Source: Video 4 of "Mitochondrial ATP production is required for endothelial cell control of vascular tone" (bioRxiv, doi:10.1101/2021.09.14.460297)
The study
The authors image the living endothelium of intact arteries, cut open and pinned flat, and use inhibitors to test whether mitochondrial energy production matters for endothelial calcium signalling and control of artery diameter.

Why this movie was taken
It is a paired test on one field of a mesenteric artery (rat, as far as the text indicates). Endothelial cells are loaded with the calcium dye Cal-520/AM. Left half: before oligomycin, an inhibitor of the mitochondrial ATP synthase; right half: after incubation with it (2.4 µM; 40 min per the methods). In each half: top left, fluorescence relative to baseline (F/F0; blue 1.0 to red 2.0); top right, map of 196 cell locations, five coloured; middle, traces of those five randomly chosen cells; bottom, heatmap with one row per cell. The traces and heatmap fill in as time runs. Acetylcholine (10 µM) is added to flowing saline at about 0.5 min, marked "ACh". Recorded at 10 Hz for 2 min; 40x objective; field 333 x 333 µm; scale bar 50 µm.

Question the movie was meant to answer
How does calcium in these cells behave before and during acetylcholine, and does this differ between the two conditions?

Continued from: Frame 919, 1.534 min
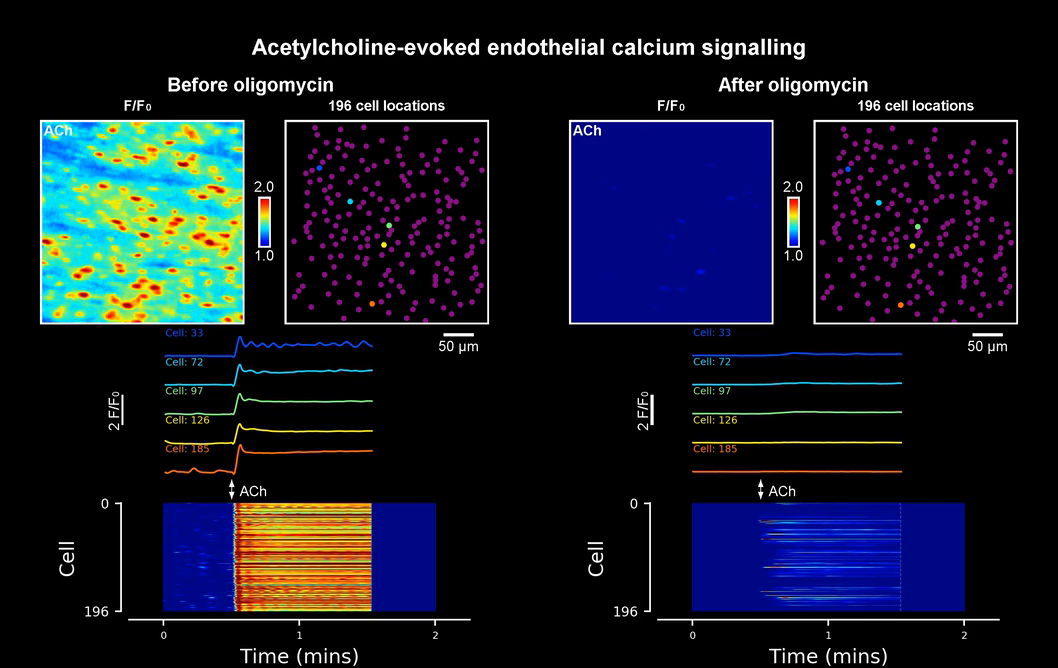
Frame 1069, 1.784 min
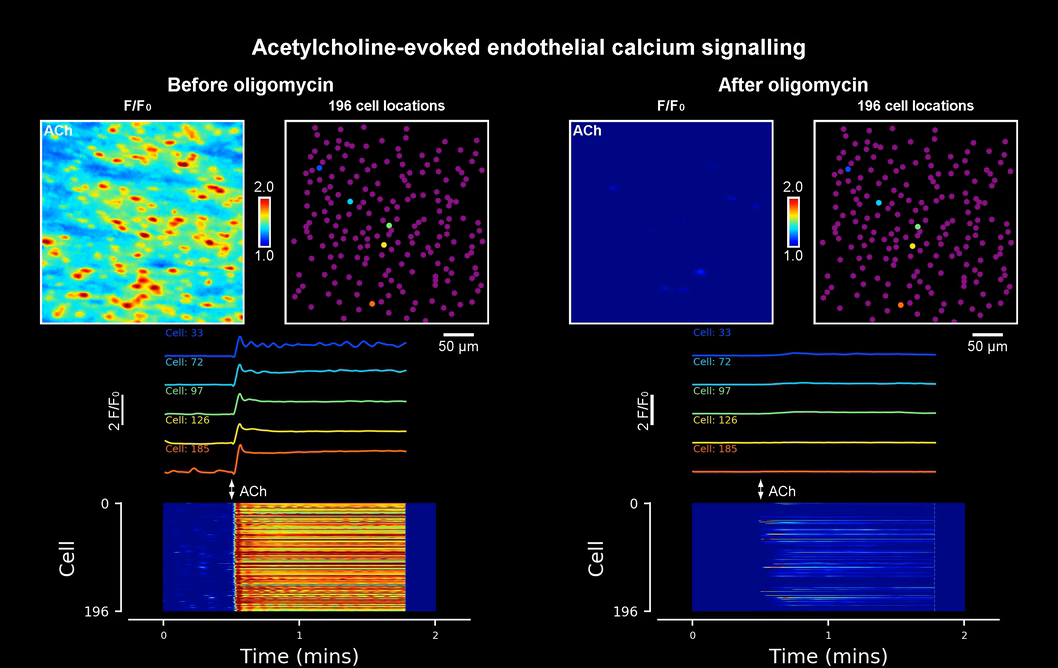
The endothelium before oligomycin still sustains its calcium signal about 75 s after acetylcholine, so release and entry continue almost to match clearance. Most heatmap rows stay high, the hottest spots persist in the same cells, and cells 72, 97, 126 and 185 remain nearly level. Bright spots and dimmer stretches alike slip by about 1%, perhaps an early decline, though too small to call run-down. Cell 33 keeps cycling every 6 to 7 s, but its latest rises are smaller than the pair near 1.4 min; its store release and refilling probably sit near the edge between oscillating and steady modes.

After oligomycin, activity keeps thinning to a handful of cells: two central cells fall to rest, and the small rises in cells 33, 72 and 97 sink to about 0.05 F/F0. Against this trend, one cell near cell 33 faintly brightens, and the cell between 126 and 185 reaches its strongest level so far. Residual IP3-linked release therefore probably persists in isolated cells, at times renewed more than a minute into acetylcholine, but no plateau forms across the sheet.

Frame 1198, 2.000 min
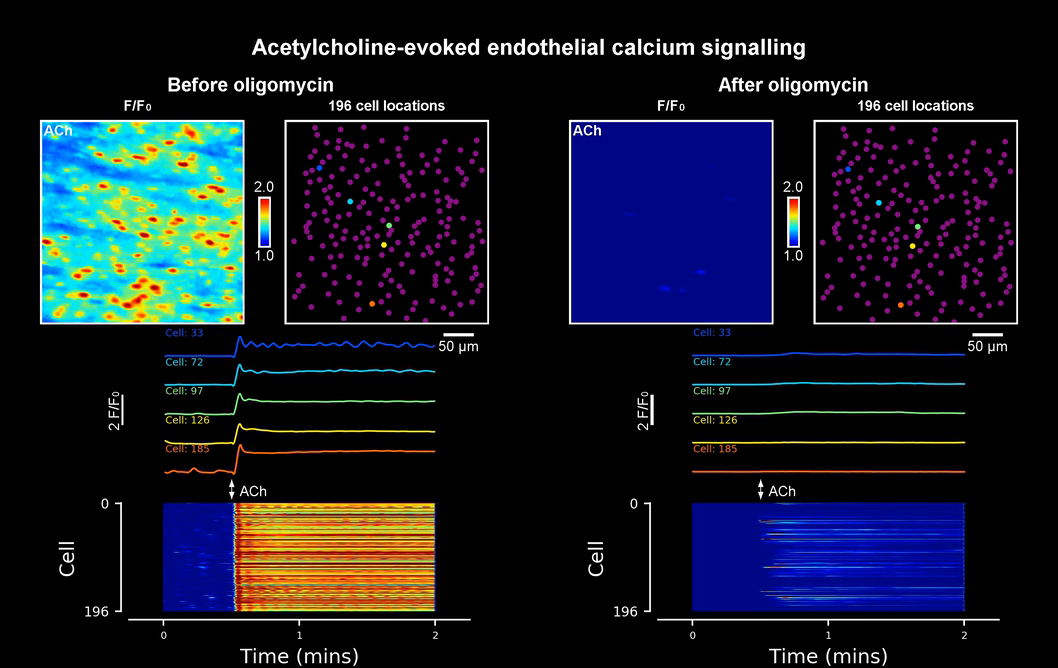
The endothelium before oligomycin ends the recording with its calcium plateau almost intact, about 90 s after acetylcholine. Most heatmap rows stay high and cells 72, 97, 126 and 185 remain level. The slight decline I noted continues by only another 1%, leaving the sheet at its level of about 1 min, and cell 33 continues with small, uneven cycles.

After oligomycin, isolated cells still signal weakly: the cell between 126 and 185 persists but dims, one beside 72 faintly appears, and one of the pair near 185 brightens again after its earlier dimming. This recurrence suggests those cells retain some releasable calcium, but all five traces are back close to baseline.

Across the movie, the same sheet loses its visible basal events and nearly all of its synchronized rise and plateau. That supports a need for mitochondrial ATP synthesis, with other ATP sources apparently insufficient here. IP3 production, store filling or IP3-receptor release could each be the failing step from this movie alone. In earlier work on rat arteries, oligomycin nearly abolished basal events without reducing the ionomycin-releasable store (PMC6341391), which makes an empty store the least likely of the three. Without a time-matched control or washout, run-down and reduced dye response remain possible.

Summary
Endothelial cells convert acetylcholine into a calcium signal: in endothelium generally, M3 receptors drive IP3 production, IP3 receptors release stored calcium, and calcium entry sustains the rise, prompting muscle relaxation. Before oligomycin, single cells produced brief, local calcium events during the first 0.5 min. Acetylcholine then triggered scattered cells, and between about 0.516 and 0.531 min most of the sheet rose almost together, too fast for one cell-to-cell wave. One corner lagged by only about half a second. Calcium peaked near 0.55 min, rose again together in most cells about 5 s later, then settled onto a plateau lasting until 2.0 min, with cell 33 oscillating.

After oligomycin, no basal event was visible until just before acetylcholine was marked, near 0.5 min. A few isolated cells then responded, some clearly; more joined, mostly weakly, until roughly a quarter of heatmap rows were raised by 0.78 min, but recruitment then stalled and most signals faded. Cells 33, 72 and 97 rose by only about a tenth of their former peak, and 126 and 185 stayed nearly flat. Mitochondrial ATP therefore probably supports IP3 production or IP3-receptor release. The movie cannot exclude poor store filling, but earlier work on rat arteries found store content unchanged by oligomycin (PMC6341391).

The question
The movie clearly shows the difference in this field, but only partly establishes its cause. Before oligomycin, calcium flickers at rest, then rises across nearly all cells and stays high. After it, basal events are absent and acetylcholine evokes only sparse, mostly weak responses. Compare 0.516 and 0.531 min for recruitment, 1.283 min for the plateau, and the complete traces and heatmaps at 2.000 min. The authors' companion movie of basal activity (Video 2), with a cell map that looks the same, shows the same loss of spontaneous events over 2 min. A dependence on mitochondrial ATP synthesis is the likely reading. However, with one field and no time-matched control, run-down, dye loss or other drug effects remain possible, and F/F0 cannot compare absolute resting calcium. Artery diameter is not shown.

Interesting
First, basal events disappear as well as evoked ones. A defect limited to acetylcholine binding would not easily explain this; a shared step such as IP3 supply or IP3-receptor opening would. Moderate confidence: basal events are brief and small, but in other rat arteries oligomycin also nearly abolished them, without reducing ionomycin-releasable calcium (PMC6341391). Photorelease of IP3, which bypasses its synthesis, would separate IP3 supply from receptor opening.

Second, a minority of cells still respond after oligomycin, some repeatedly and one most strongly more than a minute into acetylcholine. They may have more residual ATP, fuller stores or higher acetylcholine sensitivity. The responses are clear; the cause is a guess. Matching cells between runs, measuring ATP with a sensor and giving graded acetylcholine doses would test it.

Third, under the same agonist, cell 33 oscillates irregularly while the other traced cells become steady. It is not unique: of 175 cells that could be measured in the image, about a quarter cycle at least three times during the plateau and about half show no clear cycle, though the display limit may hide cycles in the hottest cells. Cells may differ in IP3 level or store refilling. Repeated stimulation, with entry or SERCA partly blocked, would test whether the same cells always oscillate.

